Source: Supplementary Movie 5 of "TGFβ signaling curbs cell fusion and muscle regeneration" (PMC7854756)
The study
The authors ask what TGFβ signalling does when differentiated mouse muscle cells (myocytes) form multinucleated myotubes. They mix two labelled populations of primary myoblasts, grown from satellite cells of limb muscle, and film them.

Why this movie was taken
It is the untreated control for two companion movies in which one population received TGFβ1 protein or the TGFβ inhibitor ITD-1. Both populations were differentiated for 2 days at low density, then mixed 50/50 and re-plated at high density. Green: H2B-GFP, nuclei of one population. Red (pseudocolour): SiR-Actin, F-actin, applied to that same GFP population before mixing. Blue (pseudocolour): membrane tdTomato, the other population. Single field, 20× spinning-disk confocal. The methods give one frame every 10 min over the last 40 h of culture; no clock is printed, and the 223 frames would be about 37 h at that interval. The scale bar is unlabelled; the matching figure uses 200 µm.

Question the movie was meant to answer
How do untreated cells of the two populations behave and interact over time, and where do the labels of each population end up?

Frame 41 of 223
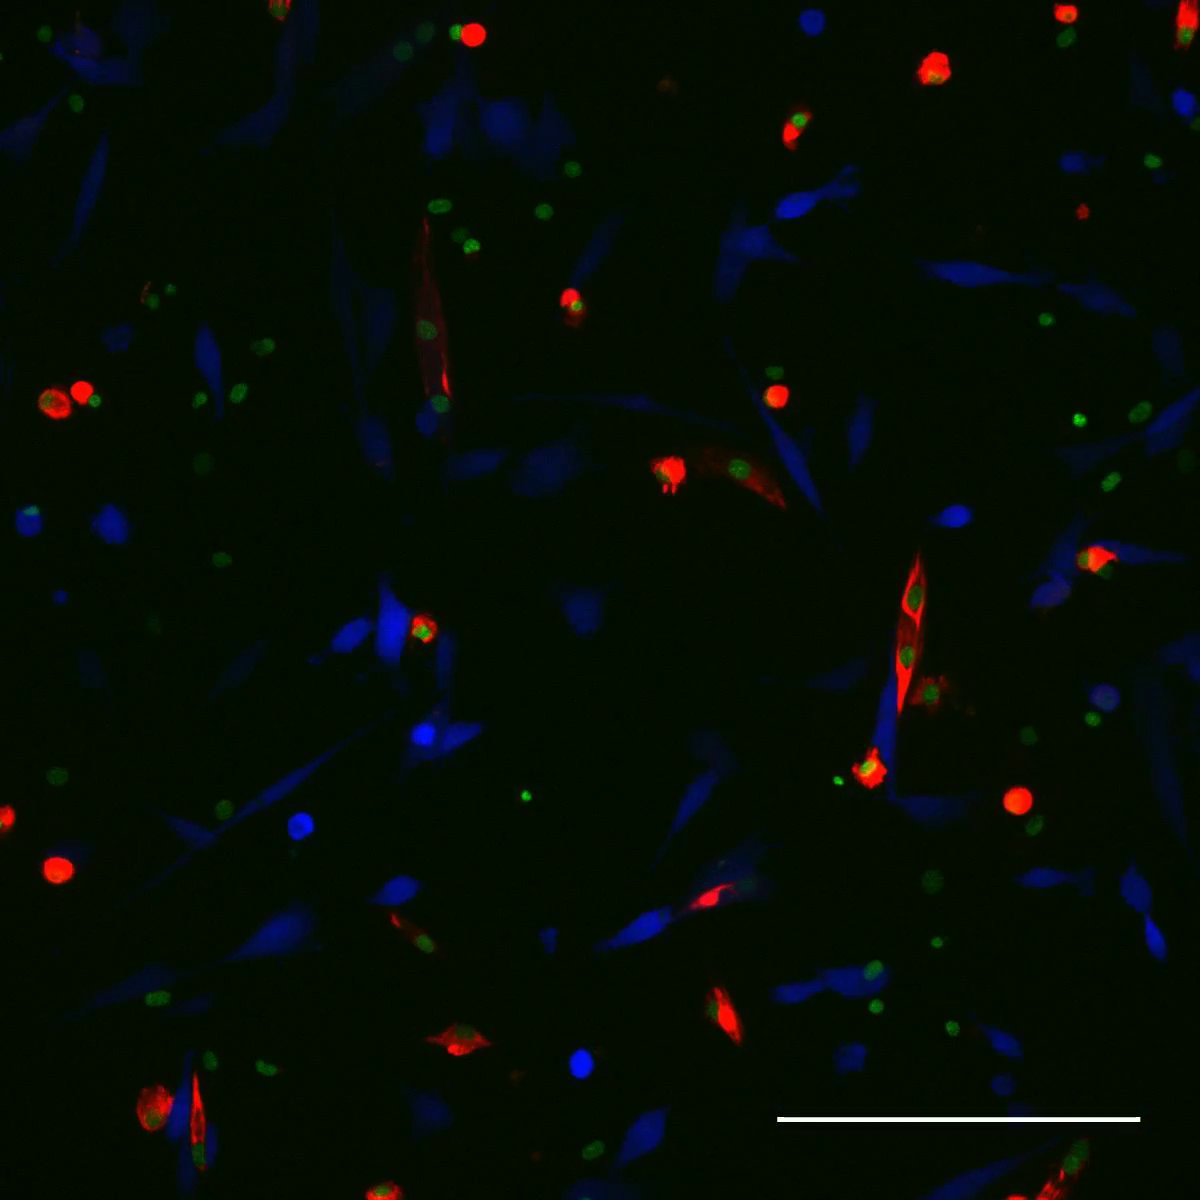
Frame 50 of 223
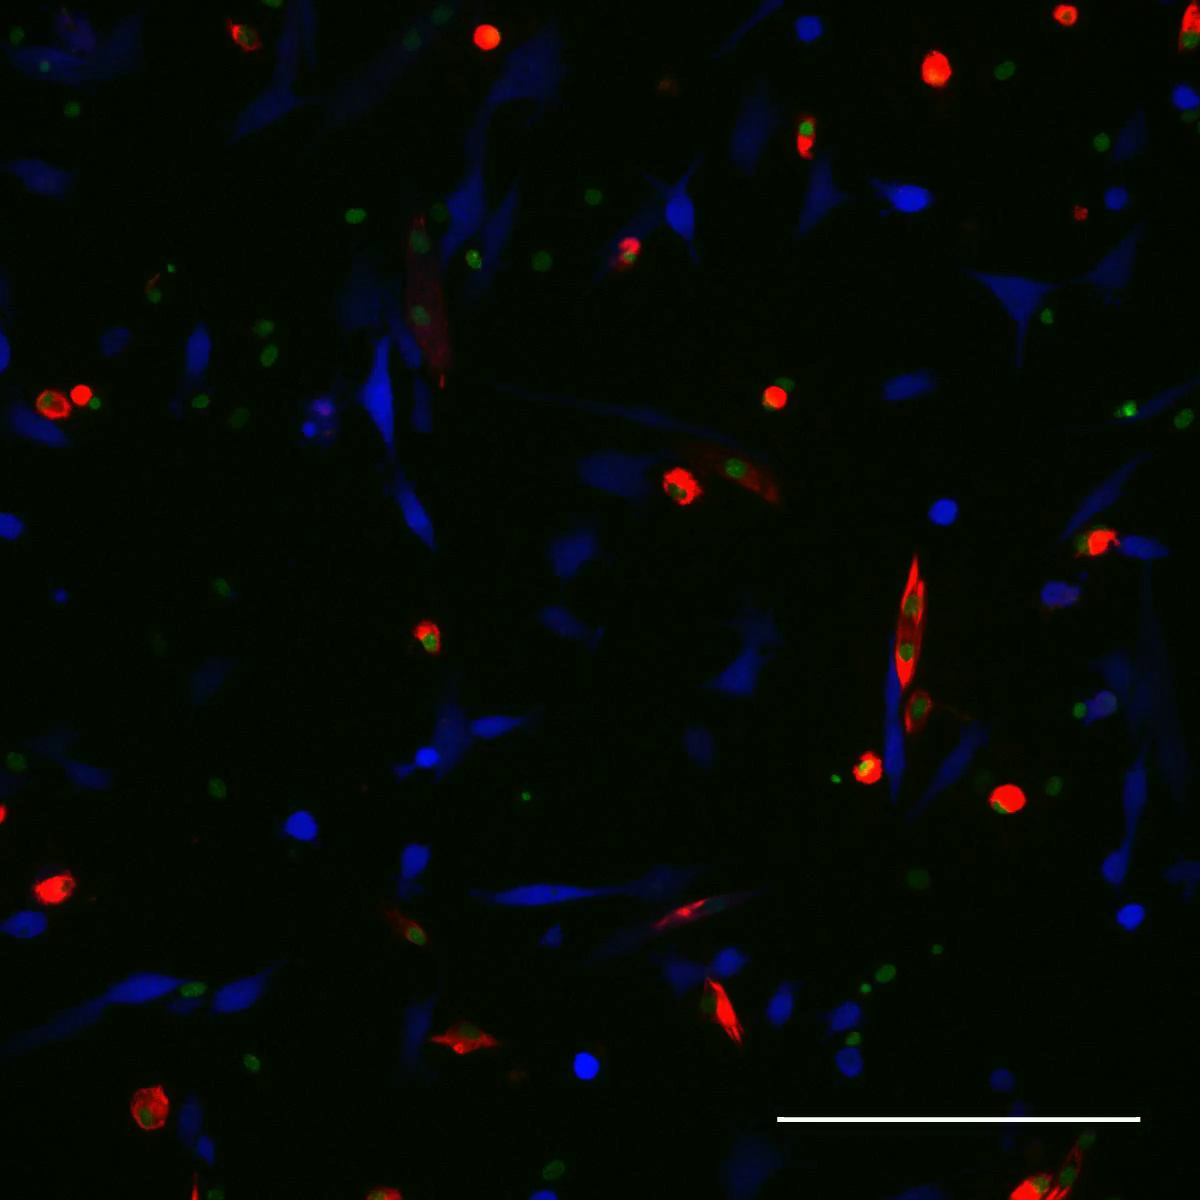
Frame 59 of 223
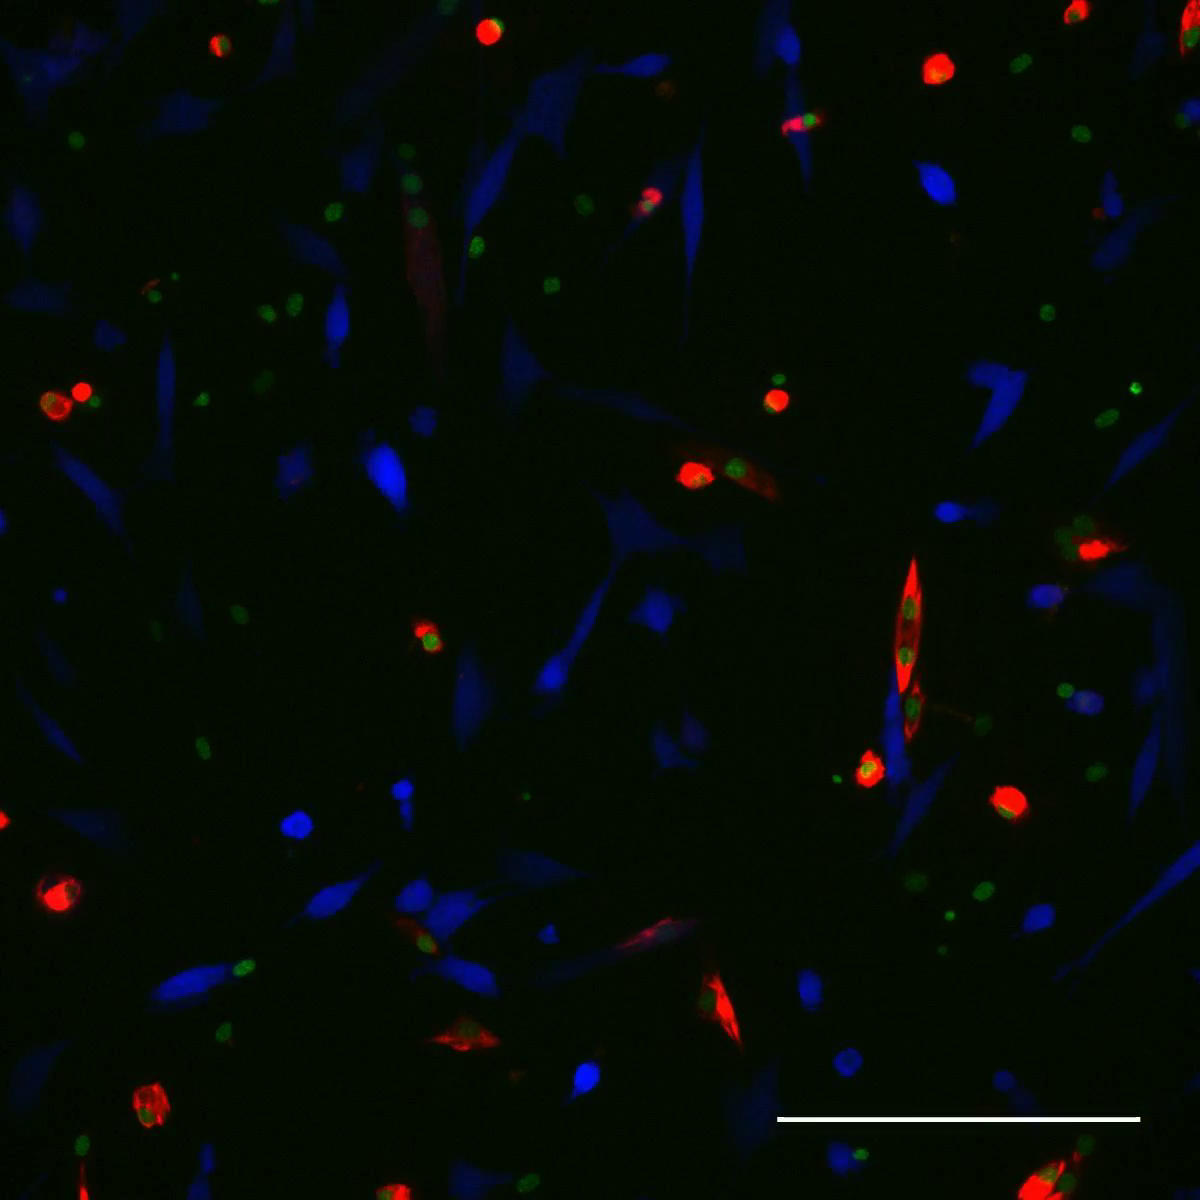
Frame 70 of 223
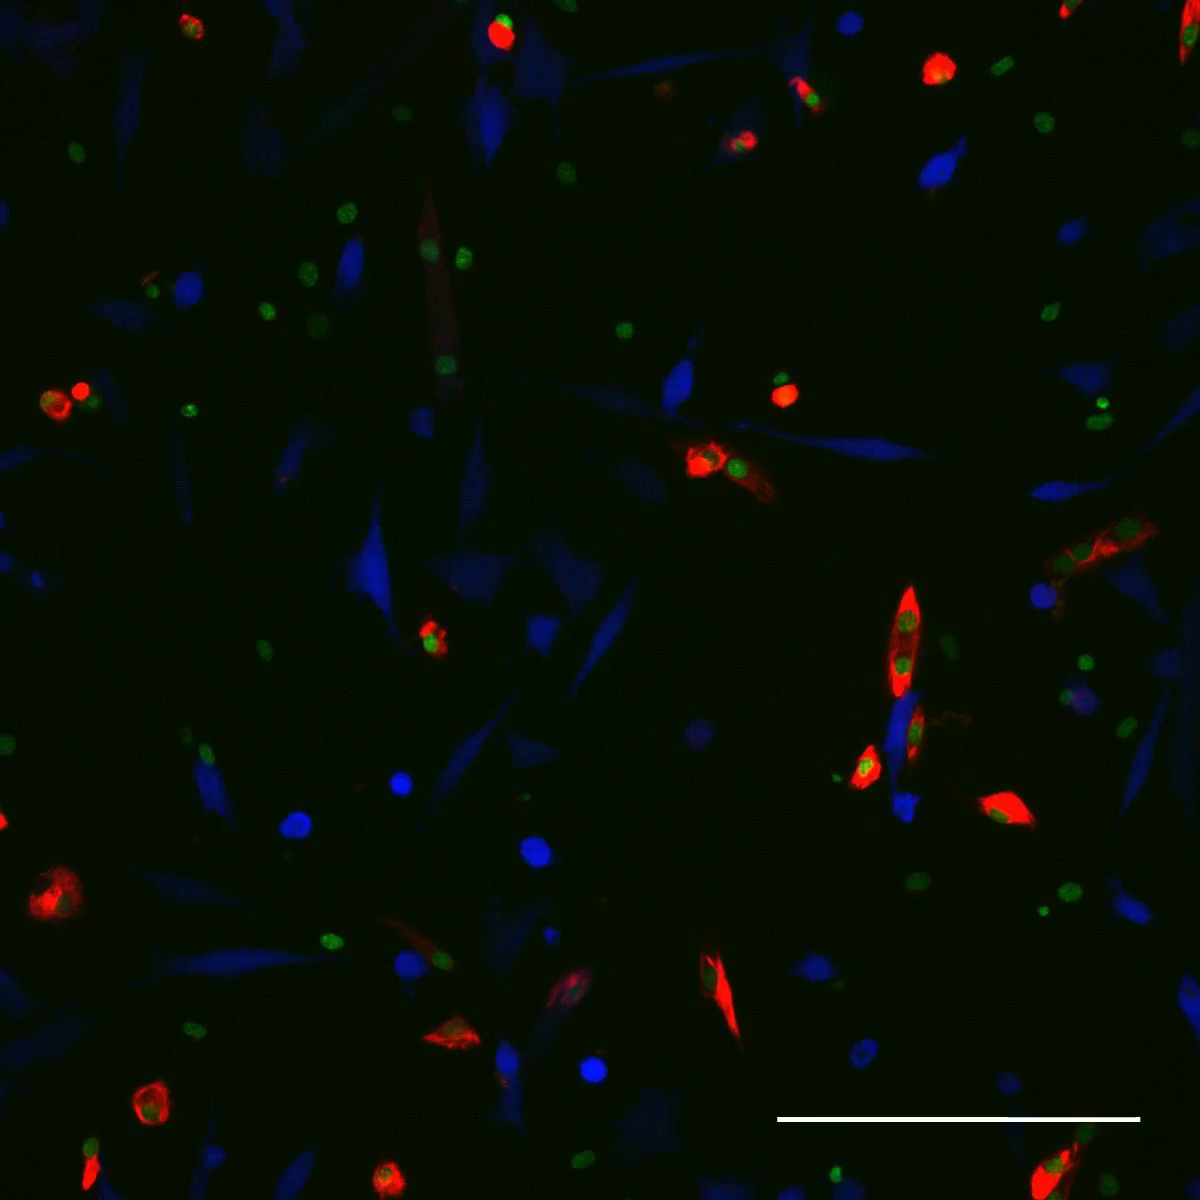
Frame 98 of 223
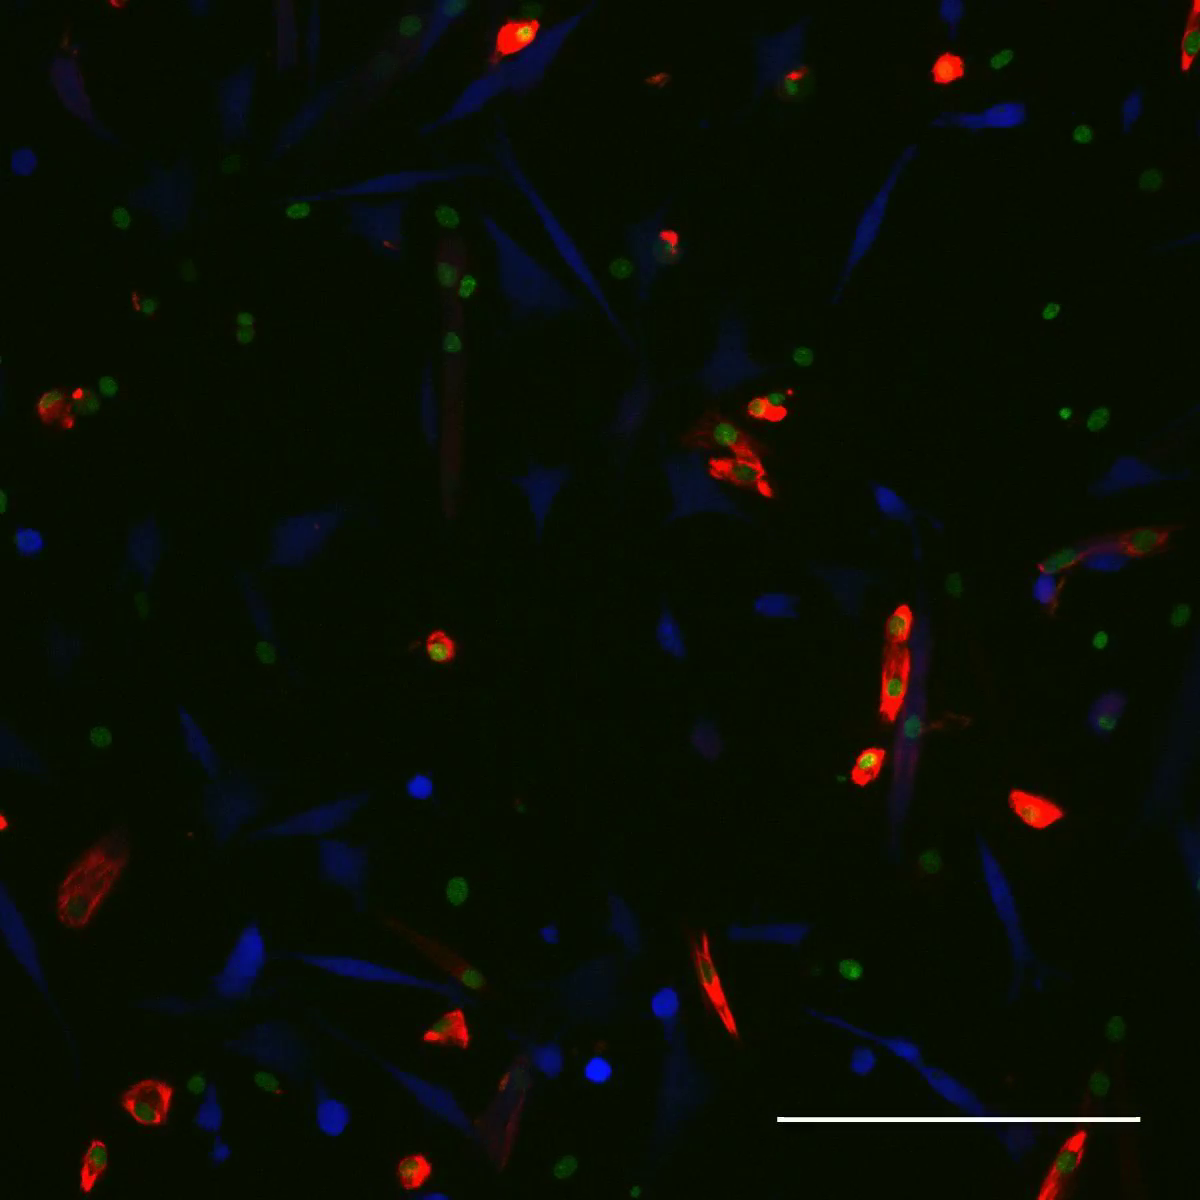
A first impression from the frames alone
One tdTomato cell with three available partners fuses with the actin-dimmest. Seen: one tdTomato cell lies for hours against the bright binucleate spindle, close to a bright round actin-rich cell, and against a small, weaker-actin cell. It merges with the small one (around frames 82 to 89), while the other two keep separate labels. This acts as a natural choice test at one time and place, so general culture conditions do not explain the outcome. Inference: the partner's cortical actin state, fusogen level or differentiation stage could decide who fuses, or SiR-Actin load could make cells refractory. One case cannot separate preference from chance, and contact area differs.

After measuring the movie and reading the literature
One muscle cell fuses, two brighter neighbours don't
One muscle cell touching three labelled neighbours truly fused with the one showing least actin dye, but that partner had started bright and had the longest border at the time, and at least one other brightly stained cell fused in the same movie, so a strict 'dimmest partner' rule fails and the cause stays open.

What would settle the question was not possible here: a model of contact and actin over many choice events, with a fusogen marker or another actin label. This is one choice event, one fusion among three partners.

The event is real. In frames 82-84 the compact, bright tdTomato cell suddenly becomes larger and paler (area 1739 to 2810 px, mean 98 to 43), and its colour appears over the small neighbour's GFP nucleus (5.0 at frame 82, 17.5 at 83, 47.6 at 95). Red filaments then lie inside the blue outline and the hybrid moves as one cell. The bright spindle and the round cell take up no lasting tdTomato. At frame 80 actin signal is small 74, spindle 129, round 159.

The reading that low actin decides is not supported. The chosen cell was itself bright at the start and dimmed as it spread. At fusion it had 76-84 px of border, against 10-23 for the spindle and 0-5 for the round cell. And a cell still bright at fusion merges with a pale hybrid at frames 168-174. When nuclei are classed by early red and followed, bright cells ended tdTomato-positive in 3/30 against 10/70 in this movie, 1/31 against 7/72 with TGFβ1 and 4/39 against 15/76 with ITD-1 (p 0.75, 0.43, 0.29).

Several measurements go the other way. All three comparisons point to fewer fusions of bright cells; bright versus faint reaches p 0.017 in the TGFβ1 movie; bright cells were tracked longer. Late snapshots show fewer hybrids among bright nuclei, though dye dilution on fusion would also give that. A strict rule fails; a bias remains possible (about 0.2).

Contact is not the whole answer either. The spindle had 63-75 px of border at frames 40-42 and 66, and 81-97 px with the hybrid at frames 88-100, without fusing. A lack of readiness in that cell is therefore a serious rival (about 0.35), unmeasured here. Geometry, timing and chance lead narrowly (about 0.4).

The paper already counts heterologous fusions and failed contacts, says about a fourth of control contacts fail and concedes that SiR-Actin might reduce cell activity. It does not analyse partner choice in the parts read. Related work links lower early tension with fate and finds actin signal rising before fusion. What is left as new is a single, well-resolved example, not a rule.

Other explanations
1. Partner readiness (differentiation stage, fusogen level), about 0.35. For: the spindle's long contacts before and after without label transfer. Against: nothing direct; its two nuclei suggest an earlier fusion, which was not filmed. Not measurable here.
2. SiR-Actin load or a dense actin cortex makes cells less fusible, about 0.2. For: in all 3 movies bright cells fused less often going forward (3/30 v 10/70; 1/31 v 7/72; 4/39 v 15/76); bright v faint p 0.017 in movie 6 (1/31 v 5/17, uncorrected); late snapshots show fewer hybrids among bright nuclei (10% v 39%, 15% v 28%, 17% v 41%); bright cells were tracked longer in main (126 v 75-82 frames), so had more time to be seen fusing; authors concede the dye 'might reduce cell activity'. Against: bright v rest p 0.75, 0.43, 0.29; at least one bright cell fuses; the snapshot is confounded by dye dilution on fusion. A strict rule fails; a bias is not excluded.
3. Overlap, not fusion, about 0.02: label mixing is abrupt and lasting, with tdTomato dilution.
4. Pure chance among three equal partners cannot be told apart with n=1 and is included in the leading account.

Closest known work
PMC7854756 (source, opened; nearest): same movie; reports heterologous fusion, unproductive contacts, and actin remodelling/spreading in fusion. Left as new: one followed case in which the same tdTomato cell had three partners. 
PMC7613732 (opened by passages): C2C12 cells that finally differentiate show lower early fluctuation-tension than non-fusing cells; also a thicker cortical actin layer in differentiated cells. Same idea of a pre-fusion mechanical state, different measure, no choice test. 
PMC10912675 (opened by passages): LifeAct signal rises as primary myoblasts differentiate before fusion; opposite direction to 'dim actin is more fusible'. 
PMC12684325 (not opened, abstract only): natural-product actin probes affect polymerization dynamics. 
PMC12854672 (not opened, abstract only): branched actin drives protrusions for mouse myoblast fusion.

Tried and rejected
Overlap instead of fusion: rejected. Snapshot hybrid fraction: shows a deficit in bright cells, but dye dilutes on fusion. First fusion detector missed the known event; nuclear blue found it, but several of its other hits are overlaps or swaps, so the event counts of a check include unchecked positives: of the 3 bright positives in main, 2 were checked by eye. Prospective tracks are partial (median 75-126 frames in main), unequal in length between classes and few in events; the other two movies were sampled every third frame. A check lost the small cell for f41-70, so a check is used for it; some blue there belongs to other tdTomato cells, notably one nearby at f41-62. Seeded tracking missed the round and small cells; re-seeding recovered the round cell only, so the small cell uses its nuclear track. A check returned nothing and was rerun as a check. The three-nucleus bright cell at f168-174 looks like fusion of bright cells, but its partners carry the same labels, so label mixing cannot prove it.

